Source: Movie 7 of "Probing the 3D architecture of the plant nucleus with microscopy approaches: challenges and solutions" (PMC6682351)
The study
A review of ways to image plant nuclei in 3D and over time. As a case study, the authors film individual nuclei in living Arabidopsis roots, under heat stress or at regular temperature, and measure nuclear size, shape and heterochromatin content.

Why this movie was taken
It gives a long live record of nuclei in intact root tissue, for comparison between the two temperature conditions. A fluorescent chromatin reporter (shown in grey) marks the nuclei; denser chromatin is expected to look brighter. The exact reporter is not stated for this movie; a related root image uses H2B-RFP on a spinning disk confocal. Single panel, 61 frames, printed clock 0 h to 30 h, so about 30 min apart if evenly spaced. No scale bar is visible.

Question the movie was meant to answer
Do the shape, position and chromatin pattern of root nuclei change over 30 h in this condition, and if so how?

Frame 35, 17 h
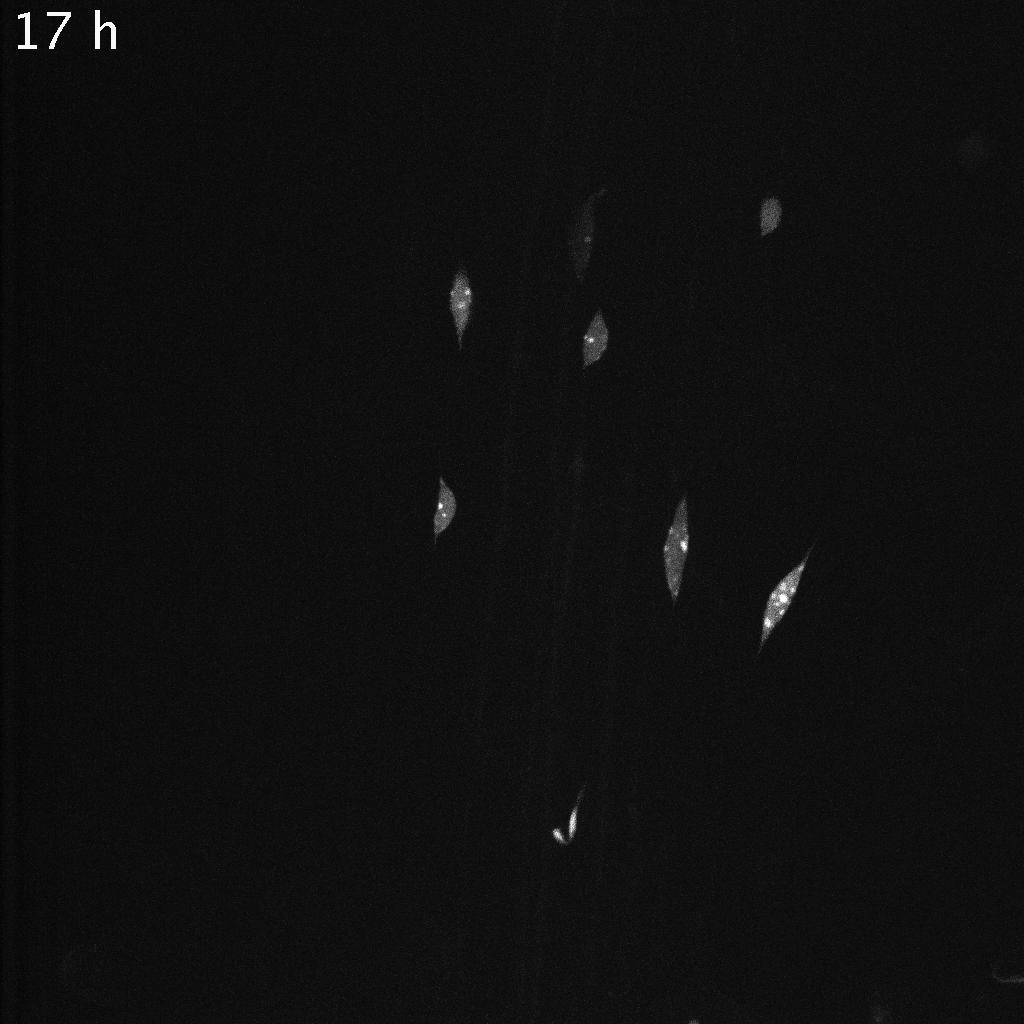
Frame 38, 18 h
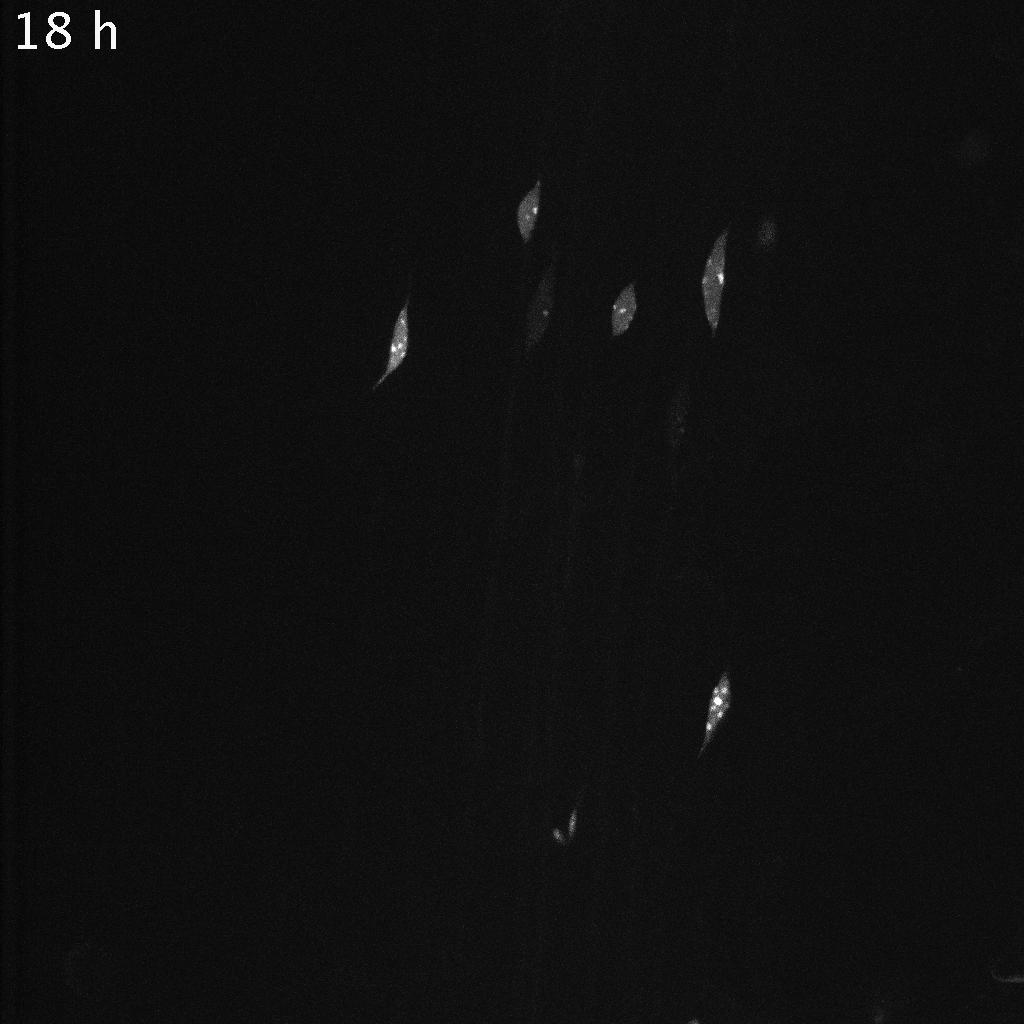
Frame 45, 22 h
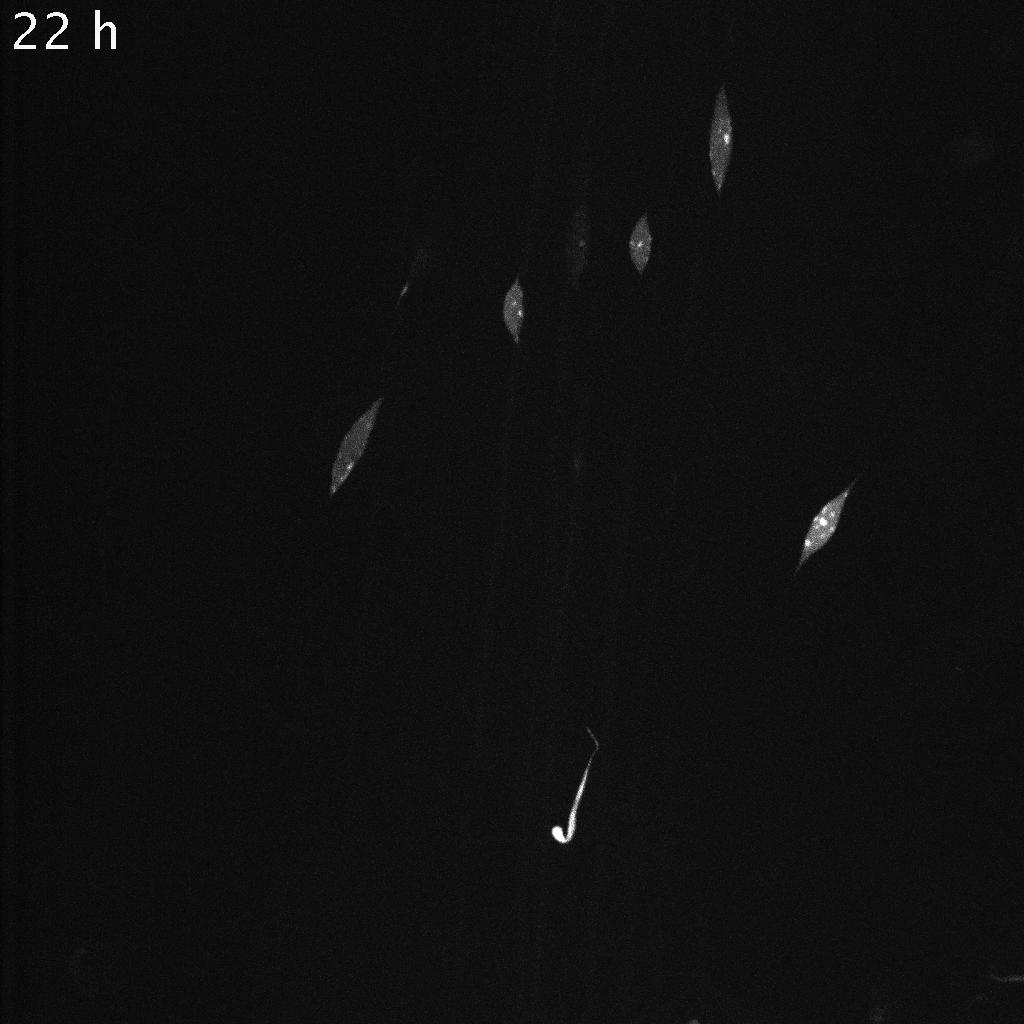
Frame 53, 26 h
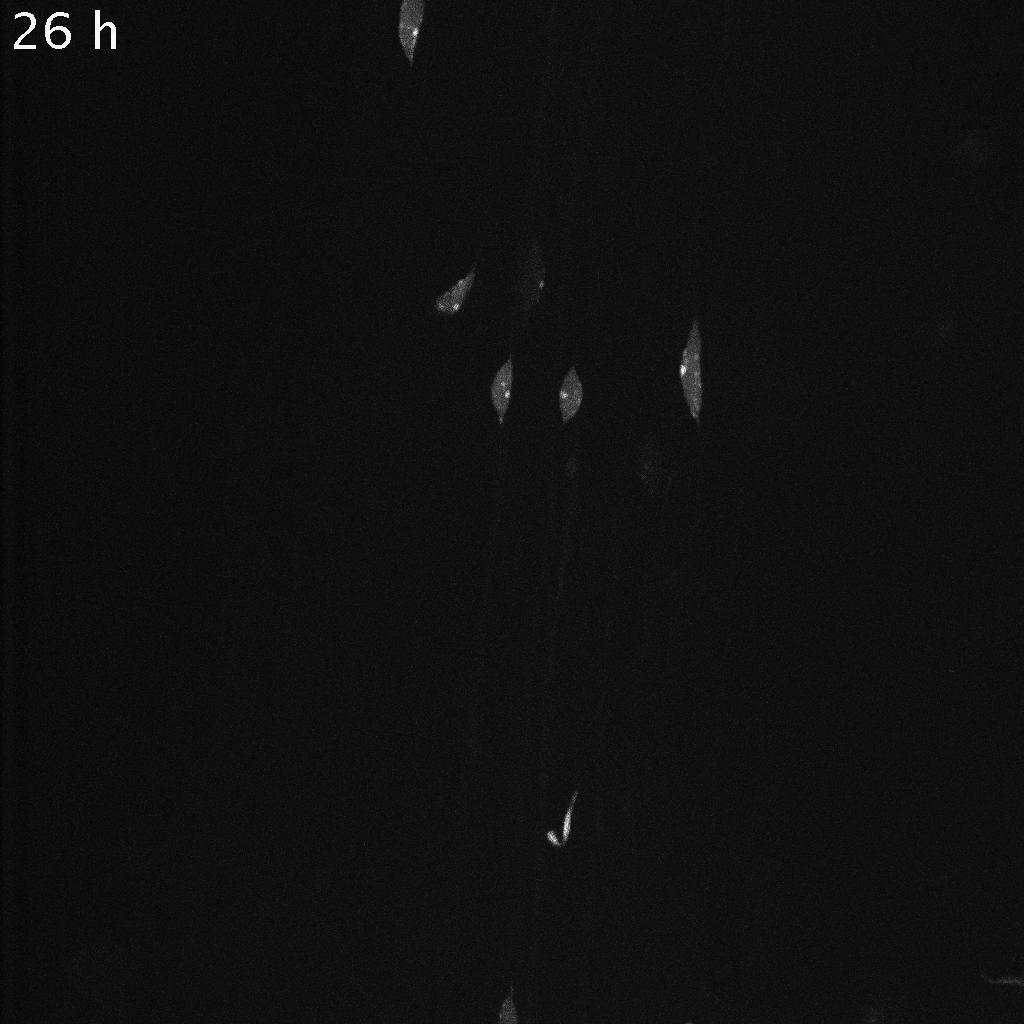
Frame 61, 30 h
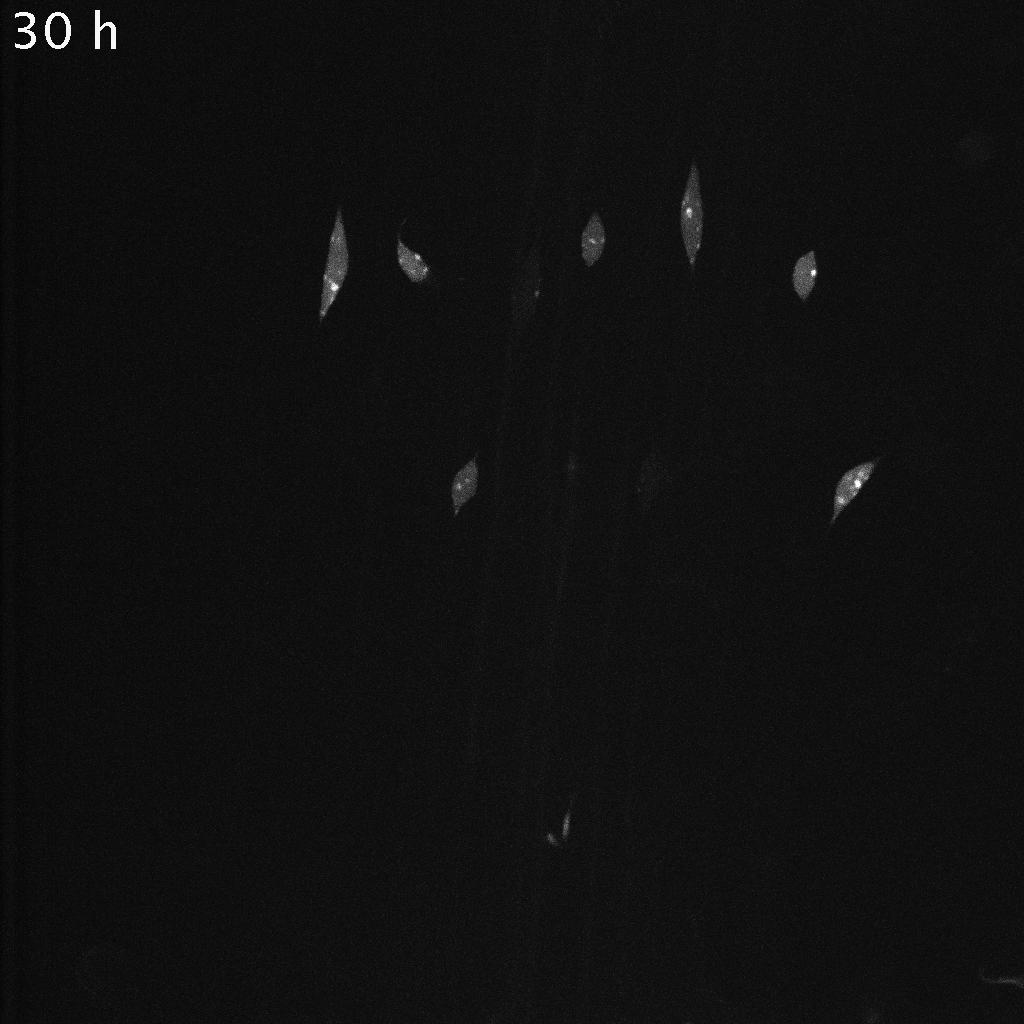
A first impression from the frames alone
The oblique nucleus may be shuttling inside a root hair. Seen: this nucleus appears at the side edge near 14 h, then runs along one straight path tilted about 20 degrees from the lanes of the other nuclei. Its lower turning point is nearly the same near 18, 21 and 27 h. It leaves past the side edge and comes back along the same line. It is also among the brightest nuclei, drawn out at both tips and deformable. A fixed straight track several nuclear lengths long that crosses the files is hard to explain by a cytoplasmic strand inside a normal axial cell. Known: in Arabidopsis root hairs the nucleus enters the hair, moves on actin with myosin XI-i, and is strongly elongated. Inference: the track may be a root hair lying across the root, with the repeated turning point near one end of the accessible track. This would also explain why this nucleus differs from the spindles. A tilted or displaced cell remains possible.

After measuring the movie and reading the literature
Root hair nucleus probably shuttling along its hair
One bright nucleus in an unstressed Arabidopsis root runs back and forth along a straight slanted line that extends past the last visible root wall, which is probably a nucleus moving in a grown root hair, a behaviour already known.

What could not be tested comes first. These files contain no transmitted light, wall stain, hair-cell marker or hairless mutant, and my own search for hair walls under the track failed to resolve them. The root hair reading is therefore an inference about one nucleus in one movie.

The observation holds. A bright spindle-shaped nucleus appears at the right edge at frame 30 and is detected in 24 of the 32 frames to the end. It keeps to one line, 30.5 degrees from vertical with 6 px scatter; the neighbouring lane is at 7 degrees. It ranges over about seven nuclear lengths, turns near the same inner point on three visits (frames 37-38, 43-44, 55) and once moved at least 637 px within 30 min. It is the brightest moving nucleus in 12 of 13 bright detections.

Averaging frames with nuclei masked reveals wall autofluorescence: axial files, a last right-hand wall, and hair-like tubes, one leaving a bulged cell beside the track. Fourteen of 24 detections of this nucleus lie beyond that last wall, six by more than 100 px, against 0 of 410 other detections. An ordinary axial cell does not explain this; a hair lying against the root does.

Several results count against it or weaken it. No wall pair follows the whole track. A faint late band is positive at s 620-780 (+0.13 to +0.21) but zero or negative at s 300-380 and 460-540, and control strips scatter from about -0.16 to +0.12. The projection covers limited depth, so the root could be wider than its last visible wall. Tilted shape is not unique: 23 of 251 other elongated detections match it. The nucleus was not clearly seen in 8 of 32 frames. I put the hair at about 85 percent; a displaced cell or a second root are the main rivals.

Shuttling repeats in none of the three other movies. In the heat movie one elongated nucleus lies outside the root outline, then dims to a nearly still spot; it may have left focus. The other two film younger tissue.

The paper reports only that control nuclei stay elongated and mobile; the supplement and figures 1, 4 and 6 do not show this event. Back-and-forth nuclear movement in mature root hairs is established (PMC13200780; PMC3982112). What remains is an identification, useful mainly as a caution against pooling hair nuclei with other epidermal nuclei. The motor and the reason for the repeated turning point are untested.

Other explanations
1. Tilted or displaced ordinary epidermal cell: about 6 percent. For: no hair wall resolved, and a deeper flank could extend past the last wall. Against: path crosses file walls at 23 deg; 0 of 410 other detections go there. 2. Cell of a second or lateral root overlying the field: about 5 percent. For: explains the axis. Against: no wall file and no second nucleus at that axis there. 3. Loose or sloughed cell: about 3 percent. Against: repeated return to one line (6 px rms). 4. Drift or splicing: about 1 percent. Against: walls and debris stay sharp in 61-frame averages while the nucleus moves hundreds of px. Several nuclei sharing the line cannot be excluded across exits; never two at once in 24 detections. That would weaken the single-hair reading (a hair has one nucleus) but was not seen.

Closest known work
PMC13200780 (opened) is nearest: in a mature hair the nucleus 'becomes mobile and able to move back and forth throughout the root hair cell', is highly elongated, and is rounder and less mobile in wip123/wit12. Same: back-and-forth travel, elongated shape. Differs: there it is stated as background; here one nucleus over 16 h without a resolved hair. PMC3982112 (opened): review; 77 +/- 15 um behind the growing tip, random position after growth ends, myosin XI-i in mature hairs. PMC13596882 (opened): H2B-tdTomato, nuclear entry into new hairs, an earlier stage. Tamura 2013 is the cited primary report, not opened. Left as new: only the identification of this nucleus in this movie.

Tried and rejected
Hair walls under the track by straightened averages: not resolved. Late-minus-early band: looked strong when pooled (+0.18 +/- 0.01, controls within +/-0.05), but blurred nuclear light in frames 31-33 contributes; with strict frame selection it is patchy and partly negative, so it is not used as proof. A hair tip growing into view ahead of the nucleus was dropped for the same reason. Nuclear tilt alone was dropped as a marker: 23 of 251 other elongated detections are equally tilted. Speeds in um are not given because there is no scale bar.

